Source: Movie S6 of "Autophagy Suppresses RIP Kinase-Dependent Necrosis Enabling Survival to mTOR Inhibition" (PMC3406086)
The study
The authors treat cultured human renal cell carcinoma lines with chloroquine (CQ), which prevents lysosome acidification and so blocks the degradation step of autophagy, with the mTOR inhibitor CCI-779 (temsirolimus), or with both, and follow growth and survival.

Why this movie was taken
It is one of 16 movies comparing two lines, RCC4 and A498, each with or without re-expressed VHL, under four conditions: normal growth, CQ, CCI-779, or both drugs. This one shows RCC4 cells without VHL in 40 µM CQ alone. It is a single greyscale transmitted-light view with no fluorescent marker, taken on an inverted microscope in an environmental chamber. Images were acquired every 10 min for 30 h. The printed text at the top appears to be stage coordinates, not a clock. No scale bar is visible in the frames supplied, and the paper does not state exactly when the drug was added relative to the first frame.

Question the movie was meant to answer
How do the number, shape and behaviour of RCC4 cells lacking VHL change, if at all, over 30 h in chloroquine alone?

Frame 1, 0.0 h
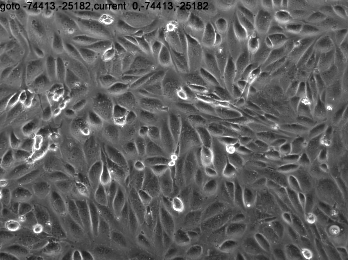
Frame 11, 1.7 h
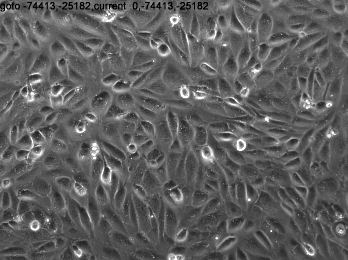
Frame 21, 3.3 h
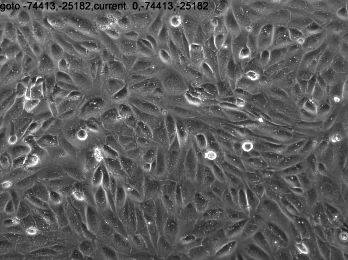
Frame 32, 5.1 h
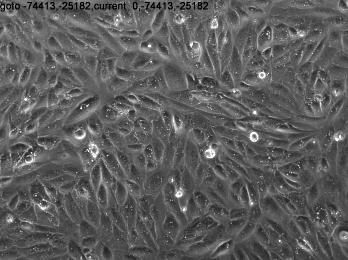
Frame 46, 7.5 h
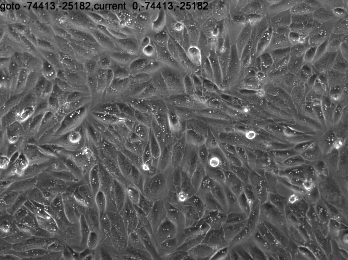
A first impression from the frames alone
A cell-in-cell-like pair: the inner body persists about 10 h, then fragments, and the apparent host collapses within about an hour. Seen: a round, bright-rimmed body sits within the outline of one broad cell from the first frames to 10.3 h. It shrinks and blebs by about 11.1 h. The surrounding teardrop then brightens at its edge by 11.6 h and is a coarse blebbed mass by about 12 h. Known: in entosis or engulfment the host usually digests the inner cell through lysosomal acidification, which chloroquine blocks. Inference: an undigested inner cell that finally ruptures could poison its host. An inner cell merely lying on top, with two coincidental deaths, remains possible in a transmitted-light view.

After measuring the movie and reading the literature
Cell-in-cell-like pair: both collapse, one case
In one kidney cancer cell under chloroquine, a round body that looks enclosed lasts over ten hours and breaks up, and the cell around it collapses about an hour later; in one other pair where the inner body condensed, the outer cell survived.

The main limit comes first. The idea that the inner death killed the host cannot be tested here: it needs two labels, depth imaging and many pairs. The only count available is 1 of 2. Two round bodies in this movie died while they looked enclosed; one outer cell collapsed within an hour, and the other was still visible 13 h later.

The sequence itself is real in that one pair. A bright-rimmed body sits within the outline of one RCC4 cell from the first frame and travels with it for over ten hours, while that cell narrows from a broad sheet to a teardrop. Between 10.4 and 10.8 h the body shrinks and becomes a blebbing, bright mass. Half an hour later its fragments stretch past the right edge of the still-spread teardrop. At 11.6 h the teardrop contracts, and by 11.8 h it is a blebbed mass.

Whether the body is inside is unsettled. Its rim contrast stayed near that of a sphere that became enclosed by a spindle outline, and below that of a free sphere. But many other long-lived rings in the field, not shown to be enclosed, score the same. Joint movement for ten hours is the better argument, and a tightly cupped cell would show it too.

The slow, undigested inner body fits known biology. Chloroquine-type drugs make inner cells die less often, and mostly by apoptosis. Nothing in this movie marks caspase or pH, so the match is in appearance only.

For a causal link there is the short delay, the spill before host rounding, and a rough 1% chance that a given cell collapses in such a window. Against it, the pair was picked because both died. A cell about 34 px away collapsed or rounded one frame before the inner body shrank, which points to a shared local trigger, though collapses across the movie are not clustered. A third body, which died free and then appeared beneath or within a neighbour, did not kill that neighbour in 12 h. Spot checks of four sister movies gave no clear repeat.

In the passages searched, the source paper does not mention engulfment, and the one figure made from these movies shows low-power stills at 18 h. The papers opened describe inner-cell digestion, apoptosis, division or escape; killing of the outer cell appears only for immune cells inside tumour cells. What remains as new is a single host collapse of unknown cause.

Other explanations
1. Two deaths with no causal link, from a local trigger or background death in chloroquine (about 45%). For: nearby collapse or rounding from frame 64; 95 detected onsets in the movie. Against: low hazard per cell; no overall clustering.
2. Round cell on top of, or in a cup of, the flat cell, not enclosed (about 35%; overlaps with 1). For: no depth information; fragments pass the outline before the host rounds; low ring score is not specific. Against: 10 h of joint movement and lasting low score.
3. A large chloroquine vacuole that bursts (about 8%). For: hollow, growing ring at frames 13-30. Against: it ends as a compact, blebbing, refractile mass.
4. Host-first death crushing the inner body (about 5%). Against: the host stays spread for about 5 frames after break-up.
5. Focus change, drift or repeated frames (under 3%). Against: neighbours unchanged, small shifts.

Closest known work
Nearest, opened (passages): PMC7822940. (Hydroxy)chloroquine, concanamycin A or NH4Cl raise vacuole pH in MCF10A; inner death falls to <30% and most of it becomes apoptosis (about 20 to 80%), with similar results in three more lines. Same: long-lived inner cell with an apoptosis-like end under a chloroquine drug. Differs: labelled cells, other lines. Left as new: only the host collapse 50-60 min later, in one pair.
- PMC5624876 (opened, passages): entosis in adherent A431 and MCF7; of 13, 9 inner cells degraded and 4 exited; the entotic cell re-flattens. Differs: host survives.
- PMC10907354 (opened, passages): inner-cell death, apoptosis, release or division; no host collapse after inner death found in the passages read.
- PMC8534218 (opened, passages): outer cancer cell killed by granzyme from an internalised NK cell. Differs: two different cell types.
- PMC9102690 (opened; search terms gave no match).
- PMC5505699 (not opened): mitosis-driven entosis in adherent cells.

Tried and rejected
- First ring tracker drifted off (8-bit image error); rerun in floating point.
- Ring score as proof of enclosure: rejected, because long-lived rings not shown to be enclosed score the same.
- Collapse detector at one contrast setting: counts across movies (0-198) are not comparable; only the main count is used.
- Clustering of collapses: not significant.
- Possible repeats in the main movie: ring-bearing cell at (25,162), collapse at frames 83-85 after its ring became unclear by about frame 74; teardrop at (195,50), collapse at frames 73-76. No separate inner break-up seen; not counted either way.
- Sphere at (212,150): it died while still free, so it is not a fair test of host death after inner death; moved out of the main count.
- S8 pair at (182,165): ring fades around frames 84-92, host boundary unclear; not counted.

